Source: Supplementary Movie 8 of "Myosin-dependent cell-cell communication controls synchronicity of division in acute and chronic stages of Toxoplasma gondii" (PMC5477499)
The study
The authors examine what the myosin motors of the intracellular parasite Toxoplasma gondii do, and use photobleaching (FRAP) to ask whether parasites sharing one parasitophorous vacuole exchange material.

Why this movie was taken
It applies FRAP to a mitochondrial protein. Live tachyzoites of the type I ΔKU80 strain (the control strain, not a myosin mutant), growing inside host cells, were transiently transfected with Nt-SOD2-GFP (green), superoxide dismutase 2 fused to GFP, which marks the mitochondrial matrix. Single panel. The red ellipse numbered 1 in the first frame appears to be the bleached area (bleached areas are outlined in red in the paper's figures). The general protocol is three images, two bleaches with the 488 nm laser at full power, then 3–15 min of imaging every 5 or 10 s; the interval for this movie is not given. The printed clock, apparently min:s, reads 14:50 in the last frame; the first frame has none. No scale bar is visible in the frames supplied.

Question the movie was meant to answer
What happens to the mitochondrial GFP signal in the bleached area, and in the rest of the vacuole, over time after bleaching?

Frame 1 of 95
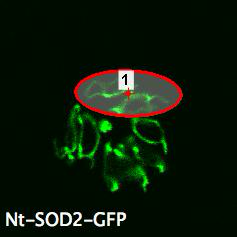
These are Toxoplasma tachyzoites growing inside one parasitophorous vacuole in a host cell, and each normally carries a single mitochondrion. In intracellular tachyzoites this organelle is known to form a lasso beneath the parasite's surface (PMC5311943). SOD2-GFP, imported into the matrix, outlines it here: closed loops ring dark cell interiors on both flanks of the group, while the short rods and patches are probably other mitochondria cut obliquely by the optical section. The round, very bright body near the left loop could be a folded or end-on mitochondrion, or accumulated reporter. Because it lies near the middle of the vacuole, it could also be mitochondrial material in the residual body left over from earlier divisions.

Tachyzoites multiply by endodyogeny, two daughters forming within each mother, and sister parasites can stay joined at their basal ends around a residual body. Such links could let soluble cytoplasmic proteins pass between cells, but a matrix protein is enclosed by two mitochondrial membranes and could spread quickly only through a continuous matrix. Bleaching one group of mitochondria tests this: exchange should restore their signal while depleting unbleached neighbours, whereas import of newly made protein should restore it slowly without that loss.

The vacuole appears to be in its pre-bleach state, because the thin, branching mitochondrial profiles inside the marked region still fluoresce. Their brightness cannot be compared fairly with their neighbours' through the overlay.

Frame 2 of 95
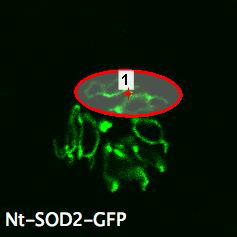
The vacuole still appears to be in its pre-bleach state: the mitochondria inside the marked region keep their SOD2-GFP signal, and no parasite outside it has clearly lost or gained any. The mitochondria change only slightly in outline. The very bright body beside the left loop now looks two-lobed rather than round, and the right-hand loop and its short tail are a little differently bent. Small movements of the organelles or parasites through a thin optical section could explain this, so it is not evidence of fusion, division or matrix exchange. The lobed outline fits a folded mitochondrion slightly better than a single round deposit, but does not settle it.

The right-hand loop reaches the edge of the marked region. If its matrix continues inside, bleaching should probably drain signal from the rest of that loop as well, through diffusion within one organelle, and this would not show transfer between parasites.

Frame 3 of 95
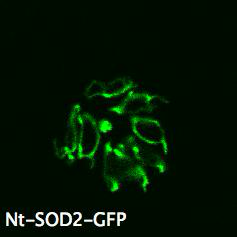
The marked parasites have not been bleached yet: with the overlay gone, their mitochondria fluoresce about as brightly as their neighbours'. SOD2-GFP fills what look like two mitochondria there. One is a flattened, wavy loop at the vacuole's edge; the other is an arched profile with a thick patch at one end, a thin tail at the other and a faint strand beneath, so it may be a second loop. They are probably the organelles of two parasites lying side by side, although a single section cannot show whether they join above or below it.

A dark gap now shows between the right-hand loop and the marked mitochondria, and the loop closes on itself. This weakens my earlier suggestion that its matrix might continue into the bleach area, so it should serve as a neighbouring donor or control.

The other mitochondria have not moved back to their first positions. This is the first image repeated without the overlay, so the round outline of the very bright body is no new observation and says nothing about how long its two-lobed form lasts.

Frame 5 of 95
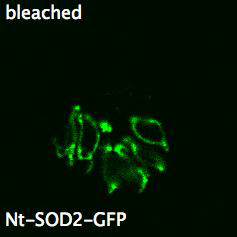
The laser has destroyed nearly all the GFP fluorescence in the two marked mitochondria: both the wavy loop and the arched profile drop to about 5% of their earlier signal, a few barely detectable specks along their former course. The organelles and their SOD2 are presumably still there, since bleaching only inactivates the chromophore, so any returning signal must come from unbleached protein supplied by another matrix or newly imported.

The right-hand loop lies next to the bleached pair yet stays a complete, bright ring, and the left loops and the bright body also keep their signal. Had the right-hand loop shared a continuous matrix with the bleached pair, free SOD2-GFP would probably have begun to drain from it already, so this favours separate compartments, though slower exchange remains possible. The small central profiles have become more curved, probably as mitochondria shift through the section.

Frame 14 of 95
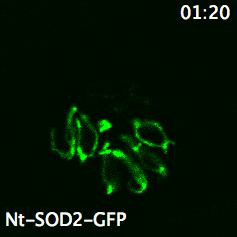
The bleached mitochondria are not being refilled: 80 s into recovery, their loops remain the same barely detectable traces, under a tenth of their earlier signal, while the adjacent right-hand loop stays a bright, closed ring. Free matrix protein would normally spread along a continuous mitochondrion within seconds, so this strengthens the case that the bleached and neighbouring matrices are separate. Import of new SOD2-GFP, which needs synthesis and GFP maturation, would probably be too slow to show yet.

The unbleached mitochondria are still moving. In a central parasite, haze between the upper patch and the lower streak sharpens into one broad, hooked band, probably a single mitochondrion tilting into the optical section, which supports the oblique-cut reading of these fragments. Its brightening is therefore not evidence of protein transfer. The outermost left mitochondrion, a bar with a branched foot before bleaching, shows a long, thin outer arc from 0:00, probably the far side of a lasso. The left loop's tail is long at 0:00–0:20, then shortens out of view, by retraction or by leaving the plane. The very bright body becomes lobed again, then compact, so its shape changes do recur, favouring a flexible, folded organelle over a rigid deposit.

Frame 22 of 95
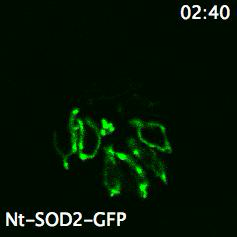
The two bleached mitochondria still receive no detectable SOD2-GFP: at 2:40 only faint threads mark their course, no more than the flicker seen earlier. The right-hand loop remains a continuous, bright ring with no obvious depletion. Another 80 s without refilling makes fast matrix exchange between these parasites less likely, although very slow transfer or import could still lie below detection.

The unbleached organelles keep changing shape. The right-hand loop goes from oval to angular, and a short arm extends from its corner toward the vacuole's centre. The central hooked band loses its hook and thins into a string of swellings, either because matrix gathers in wider stretches of one tubule or because the tubule undulates through the optical section; fission cannot be inferred. The very bright body opens into several lobes by 1:50 and stays lobed, which fits a tightly coiled mitochondrion or a cluster of fragments better than one solid deposit.

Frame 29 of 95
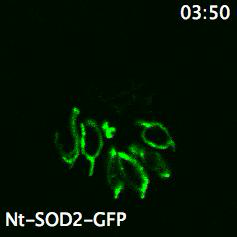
The bleached mitochondria remain cut off from their neighbours' SOD2-GFP: at 3:50 only faint, shifting threads mark them, and the adjacent right-hand loop is still a bright ring, now oval again. Another 70 s without refilling or obvious donor loss continues to favour separate matrices.

The unbleached organelles stay intact while they bend. The central string of swellings becomes one nearly continuous, curved band, so its beading was temporary and not fission; matrix redistribution or undulation through the section could each explain this. In the outermost left mitochondrion, the thick bar bends smoothly into its foot by 3:50, making a hook, while the thin outer arc first seen at 0:00 still runs beside it. Bar and arc are probably the two sides of one lasso.

The closed loop beside it puts out a tail from its narrow end, first as a short spur at 3:10 and much longer by 3:50. Because the bright spot at that pole fades as the tail appears, an end-on tubule is probably swinging into the optical section, although true extension is possible. Either way, a ring in one section can hide a tail, as expected for a lasso-shaped mitochondrion.

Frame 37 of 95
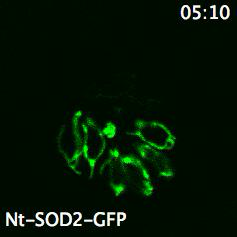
The bleached mitochondria still gain no detectable SOD2-GFP: at 5:10, only faint wavering threads mark them, while the neighbouring right-hand ring stays bright. Its thin arm toward the vacuole's centre, seen earlier, returns at 5:10 without any signal appearing in the bleached pair, so it gives no evidence of a matrix bridge.

The left loop's tail proves reversible. It shortens to a bright knob by 4:00, reappears, gives way to a thick, flat base around 4:30–4:40, then tapers out again. Brightening of the pole as the tail disappears favours a tubule swinging or folding through the section. True extension is not excluded, since brief mitochondrial extensions are known in intracellular tachyzoites (PMC5311943). Its outermost neighbour, recently a hook, forms a small loop at its base and then a longer, crossed outline with a tail, so the hook was probably part of a lasso-like mitochondrion. The bright body comes to touch the left loop, but neither visibly loses signal; overlap or contact is not evidence of fusion.

A thin arm appears at the inner pole of the faint central mitochondrion at 5:00 and by 5:10 curves outward along its flank, probably a side tubule entering the section.

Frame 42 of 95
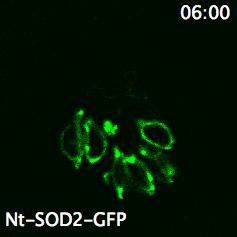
The bleached mitochondria still receive no detectable SOD2-GFP by 6:00; their faint threads shift but do not build up. The adjacent ring stays bright and becomes a smooth oval as its inward arm disappears by 5:30, so the arm's coming and going has delivered no measurable matrix protein to the bleached pair.

The unbleached mitochondria again remodel without breaking up. The left loop loses its tail between 5:20 and 5:30, leaving a knob that spreads into a thick, rounded base, the same reversible change as before. Its outermost neighbour briefly shows a small ring at its base, then its thin outer arc and thicker bar appear to meet around a dark cell interior, strengthening the lasso interpretation.

In the central parasites, faint strands now run between the upper and lower patches, which are therefore probably parts of one mitochondrion cut by the section. The arc along this mitochondrion's flank shrinks to a small, separate-looking hook between 5:20 and 6:00. A side tubule dipping out of plane would explain this; a detached fragment is possible. The upper patch also nearly touches the hooked band, but contact in one plane does not establish fusion.

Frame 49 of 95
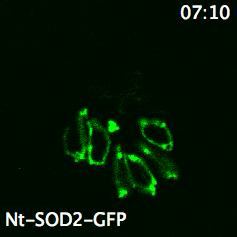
The bleached mitochondria still gain no detectable SOD2-GFP at 7:10, keeping only shifting threads, while the unbleached mitochondria remain bright. Matrix protein therefore still appears confined to each parasite, within the detection limit.

The unbleached organelles now show more clearly that there is one lasso per parasite. A thin inner strand joins the ends of the central hooked band into a closed loop around a dark cell interior. The patches beside it are linked by two faint sides into a second, narrow loop. A dark gap now separates these two, so their earlier near-contact was probably not fusion. Their long axes fan out from the vacuole's centre, as expected for a rosette of sister parasites.

The right-hand ring extends a point inward and a long tail outward at 6:30. The tail curls into a small side loop by 6:50, then folds back, while the ring stays intact. Such fast reversal suggests a flexible tubule bending through the section rather than growth.

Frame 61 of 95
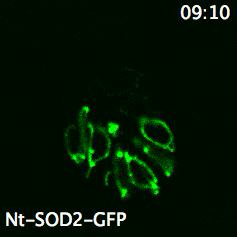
The bleached mitochondria still receive no detectable SOD2-GFP about nine minutes into recovery. Their faint threads shift without building up, and their unbleached neighbours stay bright. Any matrix exchange or import of new reporter is therefore too slow to detect so far.

The unbleached organelles keep flexing. The left loop narrows to a corner, puts out a tail by 7:50, appears open at its base around 8:10–8:30, then closes again by 9:10 with the tail still present. Such quick closure suggests that part of the tubule left the section, rather than fission and refusion.

The thin arc beside the narrow central loop, last seen shrinking to a hook at 6:00, returns at 8:50, apparently running from the inner pole, and by 9:10 is again reduced to a separate hook. Repeating this sequence in the same place favours a side tubule of that mitochondrion dipping in and out of plane over a detached fragment. The inner poles of the two central mitochondria thicken and touch near 8:10, then separate. Since both were unbleached, this contact cannot test for matrix exchange.

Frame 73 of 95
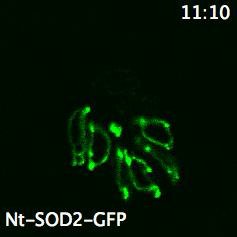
The bleached mitochondria remain unsupplied at 11:10: their faint threads have not brightened, and unbleached neighbours still hold strong SOD2-GFP, so matrix protein still appears confined to each parasite.

The main change is in the central loop, once the hooked band. Its outer side thins near the outer pole around 10:10, and from 10:30 to 11:10 a gap separates a bright, knobbed end from that pole. The knob may be the tubule turning out of the section and seen end-on, so the lasso may be intact. However, this gap lasts longer than the left loop's recent opening, and a real break cannot be excluded.

The inner poles of the two central mitochondria nearly meet again around 10:00–10:20, then part, so their contact recurs without lasting. The separate hook is gone by 9:20, which fits a side tubule dipping out of plane. Between the central loop and the right-hand ring, a hazy band resolves into a narrow, tailed loop at 10:30–10:50, then blurs again, probably another parasite's lasso passing through focus. The outermost left mitochondrion again forms a small ring at its base from 10:40, as at 5:50. The left loop's tail goes and returns, then gives way to a knob.

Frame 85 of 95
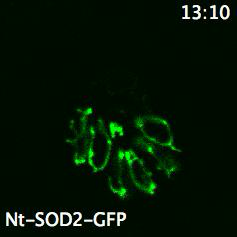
The bleached mitochondria remain unsupplied at 13:10: their traces are no brighter, and unbleached neighbours still hold strong SOD2-GFP. Two more minutes without refilling extend the evidence that matrix protein stays within each parasite.

The central lasso probably never broke. Its bright knob stays apart from the outer pole at 11:30, approaches it at 12:10 and recedes at 12:30, but by 13:10 a faint, speckled strand nearly bridges the gap, favouring a tubule that had left the section.

Other lassos change more persistently. The narrow central mitochondrion puts out an arm from its outer pole at 11:50, which curves back toward the vacuole's centre and is still there at 13:10; it may be a side branch or the lasso's other side tilting into view. The left loop opens at its upper pole from about 12:10, while its base grows a tail, then rounds off. The outermost left mitochondrion loses its smooth outer arc to short, outward-bending arms, so real breakage or branching is possible there, though unproven in one plane.

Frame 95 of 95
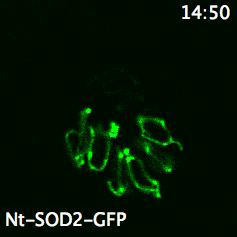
The bleached mitochondria end the movie without detectable refilling: at 14:50 faint threads still trace loops where they were bleached, so the organelles are probably intact but nearly empty of fluorescent SOD2-GFP. Their neighbours remain bright after almost 15 minutes. Each parasite therefore appears to keep its own mitochondrial matrix. This does not exclude a cytoplasmic link between the parasites, because a matrix protein could not use one unless the mitochondria themselves were continuous.

The unbleached lassos largely recover their outlines. The outermost left mitochondrion regains an outer arc, faint at 14:00, angular at 14:20 and smooth by 14:50, so the breakage I considered there is now unlikely. The central lasso is closed by 13:40 and again at 14:50, with a short tail at its outer pole, further supporting a tubule that had left the section. The left loop's upper pole still looks open, though haze spans the gap, probably tubule out of focus. The narrow central mitochondrion's curved arm persists, making it a more stable feature than the tails that come and go.

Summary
Most tachyzoites in this vacuole appear to carry a lasso-shaped mitochondrion whose matrix is filled with SOD2-GFP. The central and right-hand lassos fan out from the vacuole's centre, as expected for a rosette of sister parasites; the left pair lie side by side. Before bleaching, two neighbouring mitochondria, probably belonging to two parasites, fluoresced like the rest. The laser reduced them to faint specks (frame 5), about 5% of their earlier signal. From 0:00 to 14:50 they stayed below a tenth, while adjacent lassos, including the right-hand ring, remained bright. Two membranes enclose matrix protein, so it can spread quickly only through a continuous matrix, and none was evident between bleached and unbleached parasites.

The unbleached mitochondria flexed throughout. Tails came and went over tens of seconds to about a minute, a side arc beside one central mitochondrion appeared and shrank to a hook twice (5:00–6:00 and 8:50–9:10), the central fragments resolved into closed loops by 7:10, and the central loop seemed open around 10:30–12:30 but was closed by 13:40. Much of this probably reflects tubules bending through a thin optical section, and no fission or fusion was established. Faint loops at the bleached site suggest those organelles stayed intact.

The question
The bleached mitochondria lost about 95% of their GFP signal and did not recover: the region averaged 6% of its pre-bleach signal in the first 100 s and 4% in the last 100 s. The rest of the vacuole kept its total signal (about 1.0–1.15 times the pre-bleach level), so there was no donor loss (compare frames 3, 5, 37, 61 and 95). Matrix protein therefore did not measurably pass from unbleached to bleached parasites. In the paper's own movie of cytosolic YFP in this strain, by contrast, a bleached parasite recovers strongly within about 30 s and is level with its dimming neighbours by about 1.5 min. Exchange or import of a few percent could lie below detection in this compressed movie. Both organelles seem to have been bleached whole, so exchange between those two is untested, and no partly bleached lasso confirms that SOD2-GFP is mobile. The result does not test whether cytoplasm is shared in this vacuole.

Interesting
First, lasso tails extend, fold or vanish between images 10 s apart and last from about 10 s to just over a minute. Other live imaging found transient mitochondrial extensions of up to 30 s alongside long-lived pellicle contacts (PMC5311943), and actin and myosin A influence mitochondrial shape (PMC11486366). The mitochondrion may be a flexible tubule pushed by parasite movement or pulled at its contacts. I am confident of the shape changes but unsure of their cause. Fast volumetric imaging with a pellicle marker, with and without actin or microtubule inhibitors, would separate bending from growth.

Second, one very bright body near the vacuole's middle repeatedly switches between compact and lobed, and never becomes a lasso. About eight other mitochondria can be counted, including the bleached pair, so it may be an extra one. Mitochondrial material in the residual body is a good candidate: the paper's serial electron micrographs of this strain show coiled mitochondrial profiles there. A collapsed mitochondrion in one parasite is less likely, as these were rare and found only in lone parasites (PMC5311943). A lasso seen end-on remains possible, and my confidence is moderate at best. A residual-body marker, a membrane-potential dye and correlative electron microscopy would help.

Third, the inner poles of the two central mitochondria meet near the vacuole's centre (about 8:10), separate, and nearly meet again around 10:00–10:20. The same micrographs show mitochondria reaching through the basal neck toward the residual body, so mitochondria may approach the shared connection without fusing; I am moderately sure of contact in projection, not of its location. Bleaching just one of them, with a residual-body marker, would test both.

